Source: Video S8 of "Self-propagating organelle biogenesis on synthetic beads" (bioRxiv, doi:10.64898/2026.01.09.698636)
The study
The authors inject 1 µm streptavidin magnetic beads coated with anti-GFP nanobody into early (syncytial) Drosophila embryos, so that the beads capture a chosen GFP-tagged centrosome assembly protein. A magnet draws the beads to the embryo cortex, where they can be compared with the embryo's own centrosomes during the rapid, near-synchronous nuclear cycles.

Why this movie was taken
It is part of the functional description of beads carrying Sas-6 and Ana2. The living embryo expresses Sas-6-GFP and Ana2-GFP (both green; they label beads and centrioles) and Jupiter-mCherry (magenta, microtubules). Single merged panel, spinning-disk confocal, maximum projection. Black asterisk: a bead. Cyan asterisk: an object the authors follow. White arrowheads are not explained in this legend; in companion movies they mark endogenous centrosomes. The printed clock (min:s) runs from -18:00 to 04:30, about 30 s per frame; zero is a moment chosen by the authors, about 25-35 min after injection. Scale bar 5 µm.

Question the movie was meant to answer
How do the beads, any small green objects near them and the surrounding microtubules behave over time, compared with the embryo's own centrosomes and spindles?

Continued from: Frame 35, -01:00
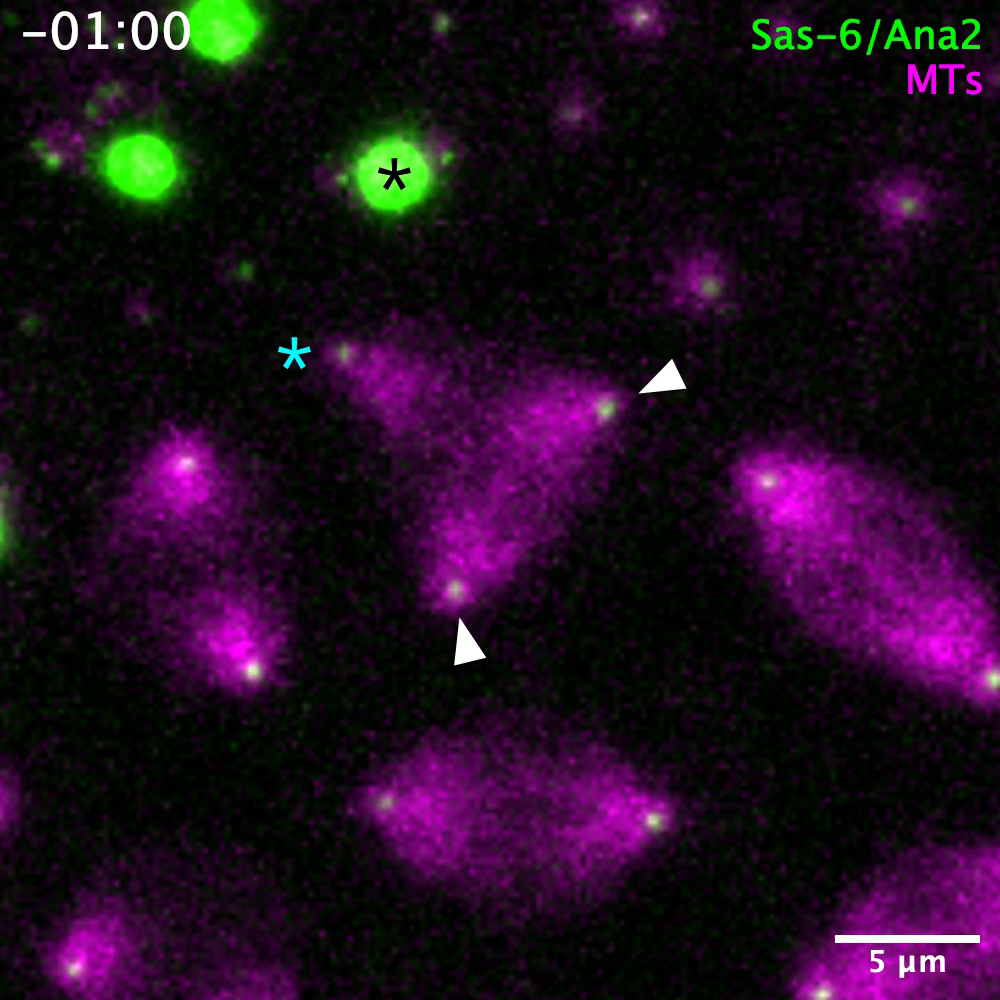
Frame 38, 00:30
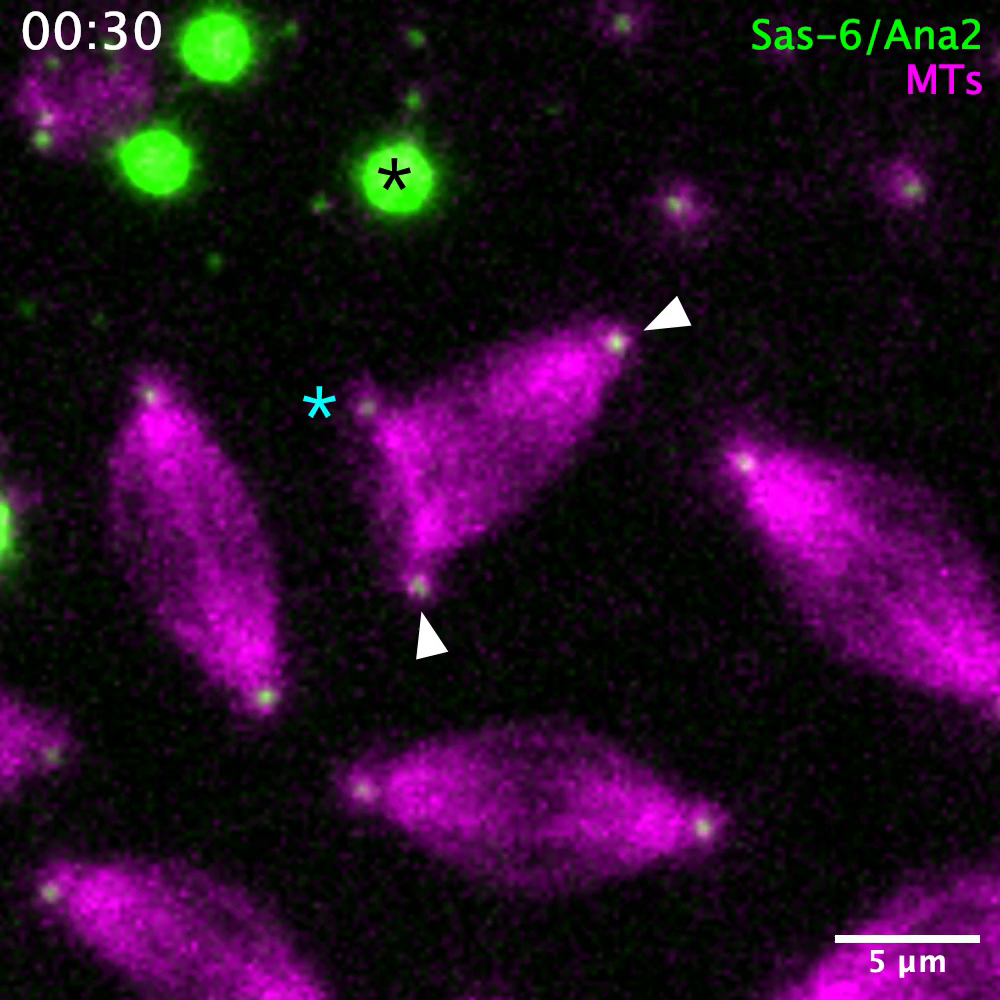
The nuclei are turning their arrays into spindles, and the extra body is being drawn into one of them for a second cycle. The laggard neighbour catches up, its separate asters becoming a bipolar spindle about 11 µm long. The endogenous centrosomes of the tripolar spindle slow as they separate, from 8.1 to 9.5, 10.3 and 10.8 µm, so the third pole again does not visibly block elongation.

The cyan-asterisked pole moves from about 8.1 to 5.3 µm off the main axis. Its cone shrinks to a shoulder tipped by a single compact focus, probably as cross-linkers and minus-end motors pull it in. Dense Jupiter-labelled microtubules now link it to the lower endogenous pole, only 6.4 µm away versus 8.9 µm to the other, so this spindle is lopsided.

Both foci beside the asterisked bead move from about 2 to 2.8 µm from its centre, in different directions, with little microtubule signal. Shared flow alone cannot explain that; the attachment inferred earlier is probably ending.

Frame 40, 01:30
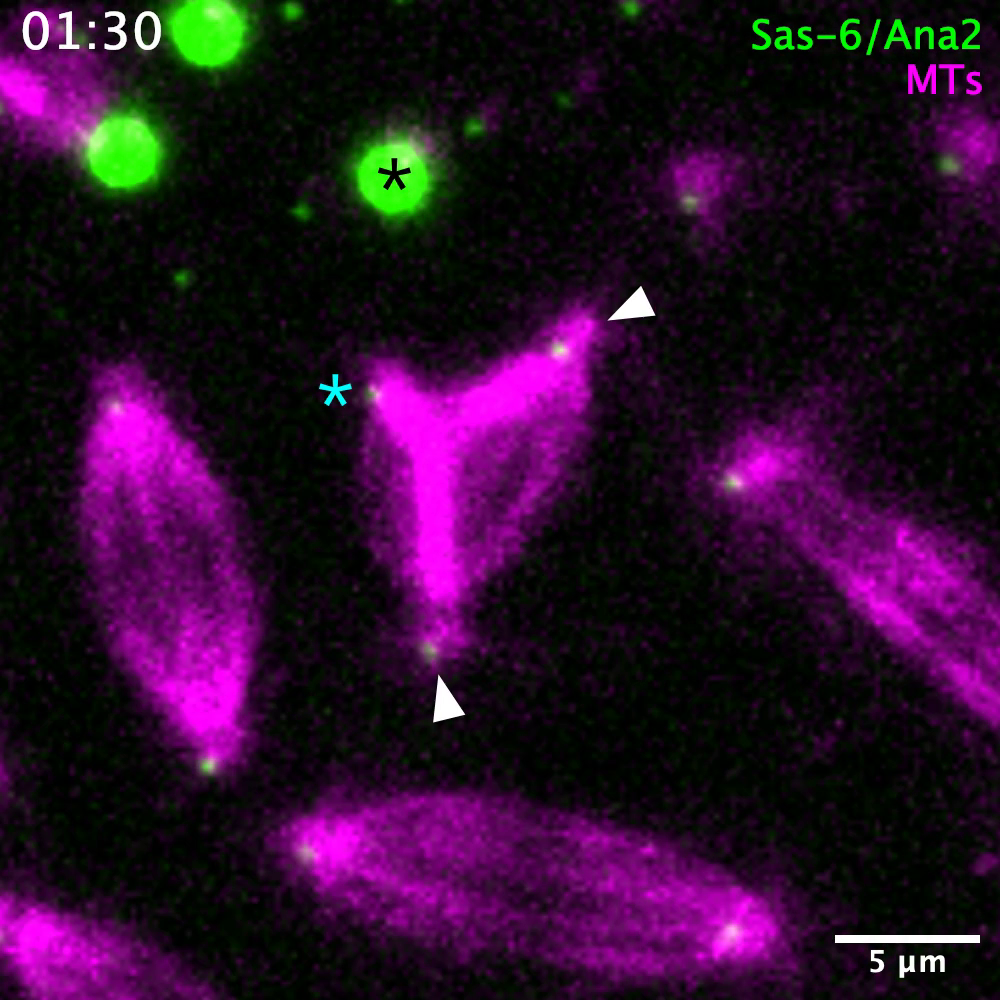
The third pole is now rearranging its spindle instead of being drawn further inward. It stays about 5.2 µm off the axis between the endogenous poles, but the lopsidedness reverses: its distance from the lower pole grows from about 6.4 to 7.5 to 9 µm, while it nears the upper pole, from about 8.9 to 7.9 to 6.5 µm. The endogenous poles separate only from 10.8 to 11.3 µm. Jupiter-labelled microtubules concentrate into a dense Y reaching all three poles, so the spindle is becoming two poles against one, probably through cross-linking and minus-end clustering, with outward sliding lengthening the shared stem.

Neighbours exit in sequence. The lower one lengthens slowly, then jumps from about 12.2 to 15 µm in 30 s, and the leader clears its polar microtubules, as in anaphase B. The left neighbour, at about 12.8 µm, and the tripolar spindle have made no such jump.

The two foci move to about 3.3 µm from the asterisked bead's centre, supporting detachment, while a new microtubule patch appears at its edge.

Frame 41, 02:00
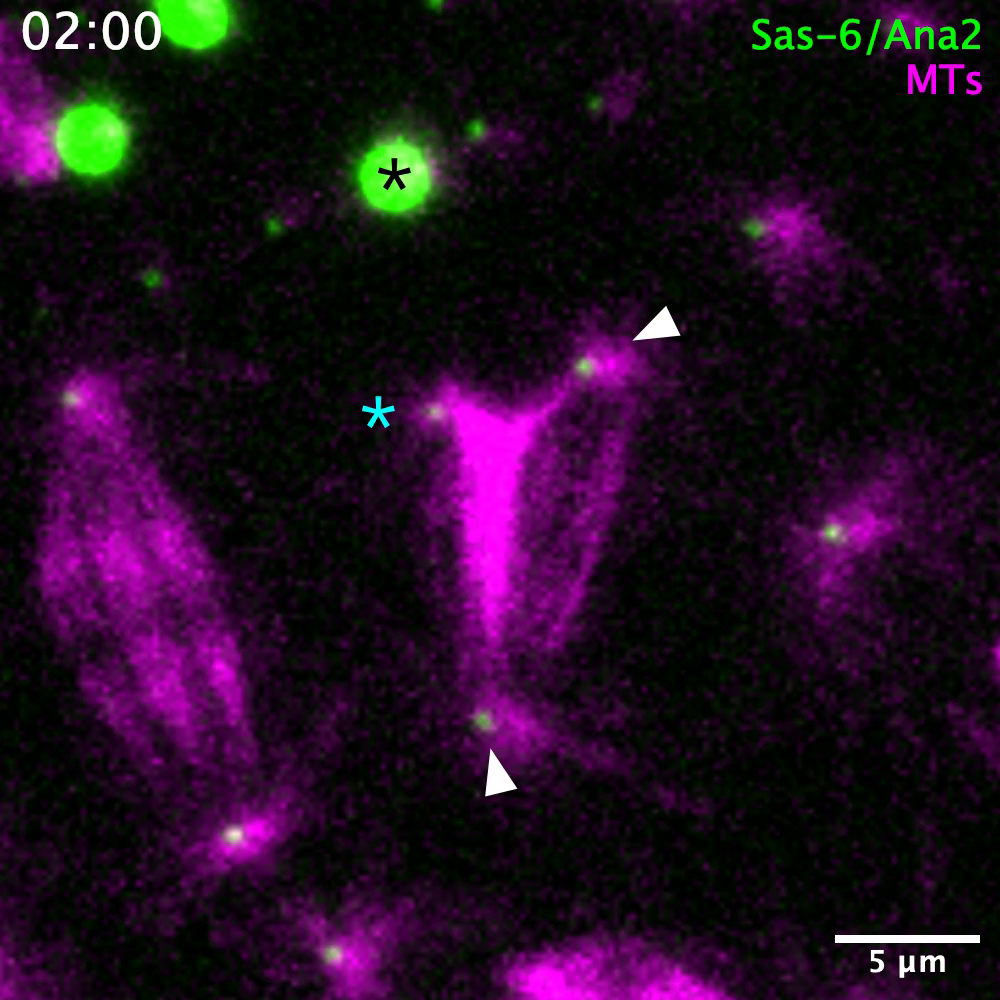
The nuclei are completing the wave into late anaphase, and the tripolar spindle exits as two poles against one. Its left neighbour jumps from about 12.8 to 16 µm in 30 s, leaving looser asters and a fibrous central body, as in anaphase B. In the tripolar spindle, the endogenous poles separate less, from about 11.3 to 12.7 µm, and the extra pole moves from about 9 to 10.8 µm from the lower pole. It also approaches the upper pole, from about 6.5 to 5.4 µm, so clustering continues while the shared stem lengthens. Split forces may limit elongation, though a later start is possible.

Both endogenous poles lose dense Jupiter-labelled microtubules. The Y becomes a wedge, broad beside the extra pole, tied to the upper pole by a thin strand and ending short of the lower one. Chromosome segregation remains unseen.

One detached focus moves to about 4.5 µm from the asterisked bead's centre; the other stays near 3.3 µm. The bead's new microtubule patch persists and the Jupiter signal over the bead as a whole rises from its mitotic low, as it did at the previous exit, though without an aster.

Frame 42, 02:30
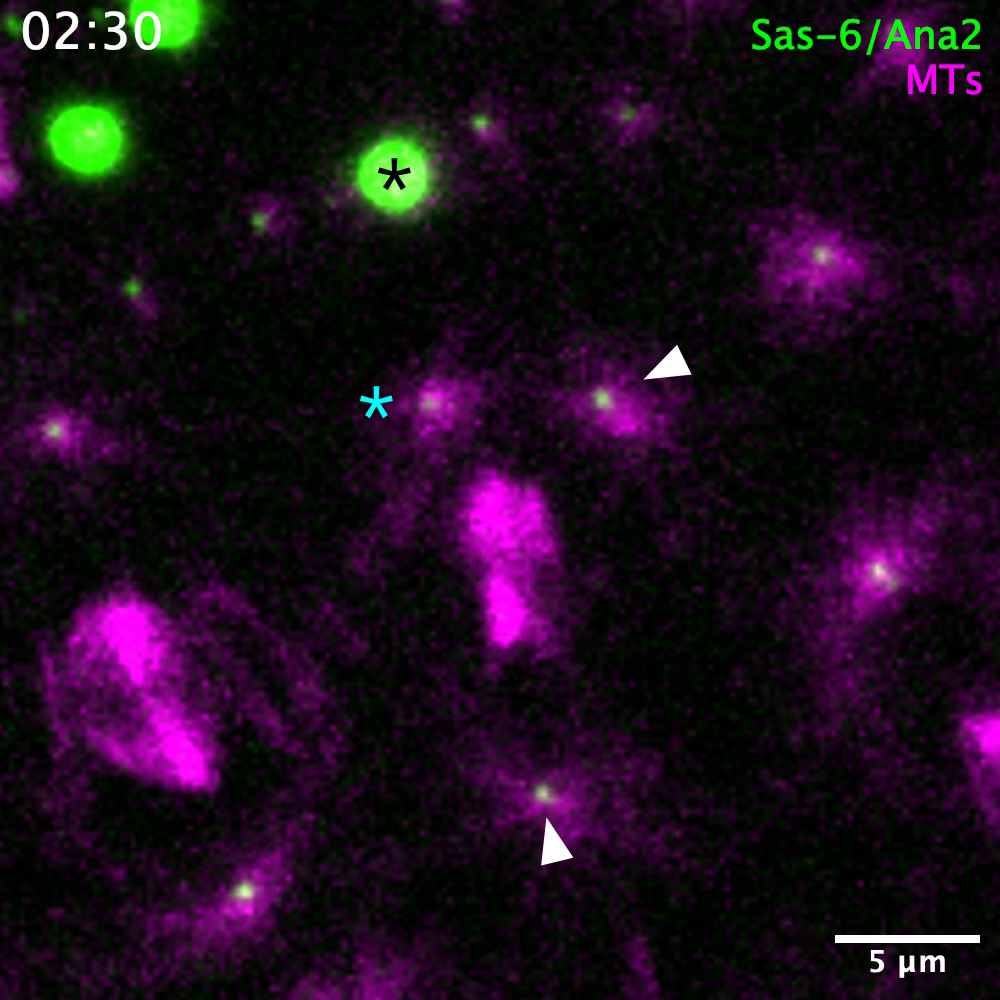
The nuclei pass into telophase, and the tripolar spindle finishes with its extra and upper poles acting together against the lower one. The wedge of Jupiter-labelled microtubules collapses into a compact midzone: two lobes with a dimmer gap, probably the antiparallel overlap, the broader facing the paired poles and the narrower the lower pole. Unlike the forked remnant of the last exit, this one lies along a single axis.

The extra pole moves from about 10.8 to 14.1 µm from the lower pole, while the endogenous poles separate from about 12.7 to 13.8 µm. Clustering has stopped: the extra and upper poles go from about 5.4 to 5.9 µm apart and now carry separate asters. The left neighbour reaches about 17 µm and compacts its midzone simultaneously, so the shorter tripolar spindle is not simply running late.

The two detached foci lie about 3.5 and 4.8 µm from the asterisked bead's centre and regain small microtubule clusters, resembling the exit response of other free bodies. Jupiter signal keeps building on the bead too, now on several sides, but as a thin halo rather than a radial aster.

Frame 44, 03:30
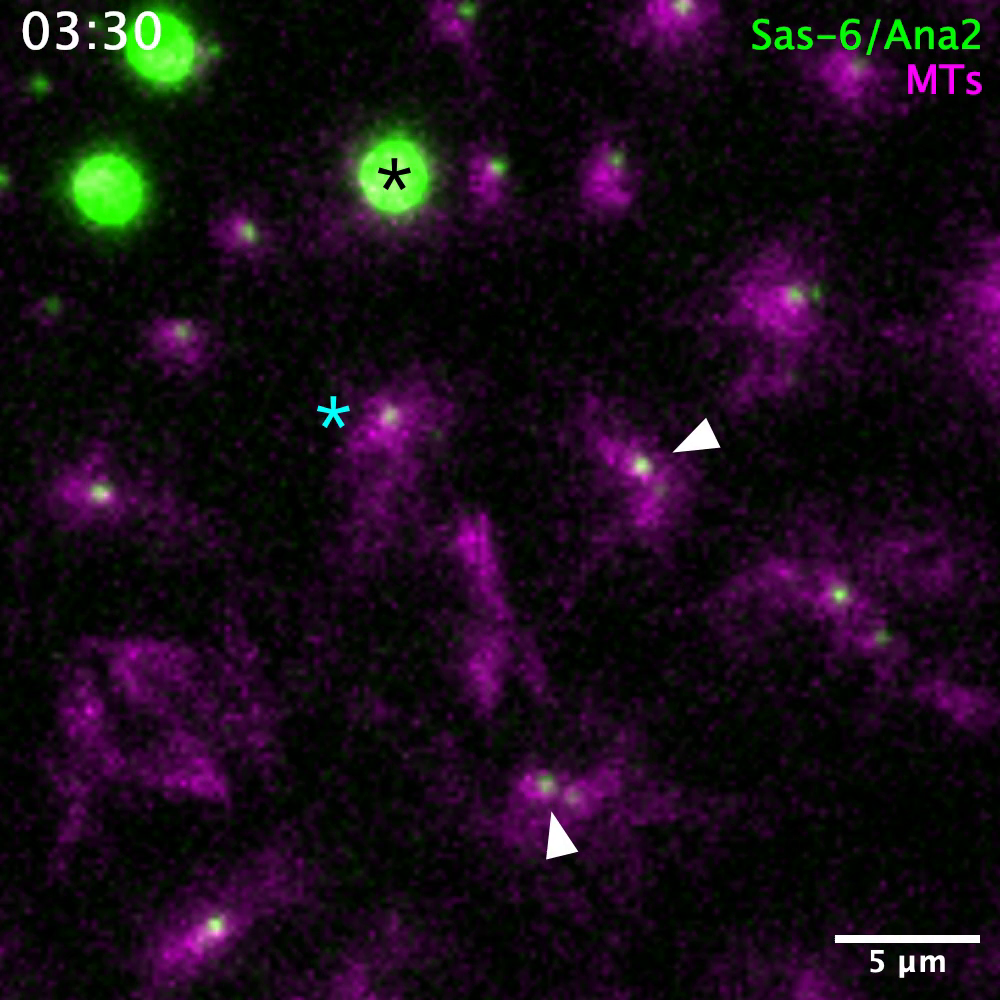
The nuclei are finishing telophase, and this time the extra pole appears to split along with the endogenous centrosomes. By 03:00 both endogenous centrosomes of the tripolar spindle resolve into two Sas-6/Ana2 foci, which open from about 0.8 to 1.1 µm. The right neighbour's pair opens from about 1.3 to 2 µm. Beside the extra pole's main focus a faint second one emerges about 1 µm away at 03:00 and reaches about 1.75 µm by 03:30, where it stands clearly above background at about a quarter of the main focus. The main focus has meanwhile grown to more than 80% of an endogenous pole's signal, so accumulation may have preceded splitting. One free cluster away from the nuclei also becomes two foci, about 0.7 µm apart.

The midzone loses its dense bundles and thins to strands. The endogenous poles slacken from about 13.8 to 11.5 µm apart, while the extra and upper poles spread from about 5.9 to 8.8 µm, mostly by 03:00, so their clustering has reversed.

The two detached foci, now about 3.6 and 5.4 µm from the asterisked bead's centre, gain stronger microtubule clusters, as do other free bodies, probably in response to falling Cdk1 activity. The bead's own halo strengthens but forms no radial aster.

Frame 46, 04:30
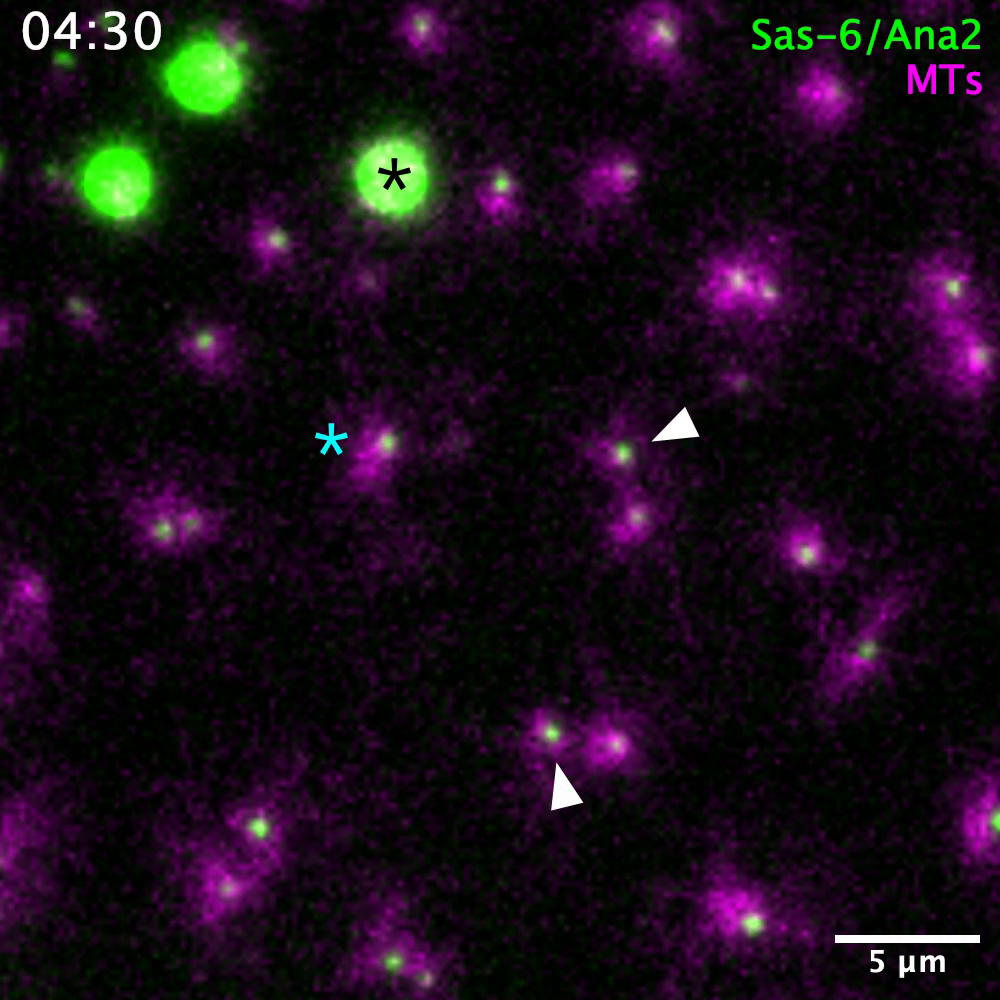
The embryo is completing mitotic exit, and its endogenous centrosomes part while the extra pole's weak partner moves off too. The upper and lower pairs of the former tripolar spindle open from about 1.1 to 2.3 µm, and the right neighbour's from 2 to 4 µm. Both poles of the left neighbour also become pairs, so disengagement is general. Central spindles vanish by 04:00, probably as their overlapping microtubules depolymerise.

The cyan-asterisked body contracts its aster around a focus now about as strong as an endogenous one, roughly 8 µm from the nearest arrowheaded centrosome. Its partner goes from about 1.75 to 2.2 and 2.5 µm away with a small Jupiter-labelled patch, keeping pace with the endogenous pairs. Yet it fades to about a tenth of the main focus while endogenous partners brighten to about half, so the split is real but unequal and the partner may not mature. The free cluster that split keeps opening, to about 1.1 µm.

The two detached foci stay single, with compact microtubule clusters. One now lies 4.5 µm from the asterisked bead, probably moved by flow. Another faint focus with a microtubule patch moves from about 2.8 to 3.7 µm from that bead, perhaps newly released. The bead keeps only a modest halo.

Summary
In this shared cytoplasm, centrosomes organise spindles under a common cell-cycle clock. The embryo leaves mitosis at about -16:30, its centrosomes begin separating into pairs at -16:00, and nuclei become permeable again around -10:30. Late anaphase follows at -08:00, and the sequence repeats about 9.5 min later: nuclear entry near -01:00, anaphase by 02:00 and new pairs by 03:00.

The beads hold far more Sas-6/Ana2 than any centrosome. They gain a patchy microtubule halo after each mitotic exit and lose most of it by the next mitosis, without a long-rayed aster. Stronger nucleation belongs to small bodies at or near them. One leaves a bead edge at -13:00 with its own focus and splits in two from -06:30, in step with the centrosomes. The cyan-asterisked body, first followed just beneath the beads at -15:00, becomes a third spindle pole in two successive mitoses, probably through chromatin-driven assembly and microtubule capture. Its Sas-6/Ana2 rises from about a quarter of a centrosome's to nearly equal, and from 03:00 it sheds a faint partner.

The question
The movie answers most of it. Beads organise microtubules weakly and cyclically. They release small bodies: the one at -13:00, another from the bead rim after -07:00, the bulge (-04:30 to -03:30), and two foci that stay attached and then separate (-03:00 to 02:00). These bodies resemble centrosomes in nucleating microtubules, serving as poles (-10:30 to -07:00 and -01:00 to 02:30) and sometimes splitting on schedule (-06:30 to -04:30; 03:00 to 04:30). They differ in being more variable: several stay single, and the extra pole did not visibly split at its first exit. Its own bead origin is likely but not proven, because its focus was not seen on a bead. Sas-6/Ana2 signal cannot show whether any body is a true centriole, and chromosomes are unlabelled. In a companion movie (Video S9) a bead itself serves as a spindle pole, so the weak halo here is not a limit for all beads.

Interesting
1. Splitting may follow Sas-6/Ana2 content. The extra pole held about 0.4 of an endogenous pole's signal at its first exit and stayed single, but over 0.8 when it split; a free cluster also grew from a faint signal before splitting at 03:00. Moderately sure, as focal depth affects brightness. New fly centrioles need Asl before they can duplicate (PMC4046630), so Asl could instead be the limit. Test with Asl and Plk4 reporters, longer tracking and correlative electron microscopy.

2. Nucleation does not scale with cartwheel protein. The bead-side foci are nearly bare at 01:00-01:30 but regain clusters by 03:30, while the nucleus-associated body stays active. Overexpressed Sas-6/Ana2 particles also nucleate microtubules without being centrioles, and need Asl to recruit pericentriolar material efficiently (PMC7328145). The observation is fairly secure, the cause is not. Test by imaging Spd-2, Cnn or γ-tubulin, and by inhibiting Ran-GTP signalling.

3. The second tripolar spindle becomes two poles against one, and its endogenous poles reach only about 13.8 µm apart, against 17 µm in a neighbour; the first reached 17.8 µm. Pole position may redistribute elongation forces. Tentative, from one nucleus. Test with a histone marker, laser ablation of the extra pole and Ncd or dynein inhibition.

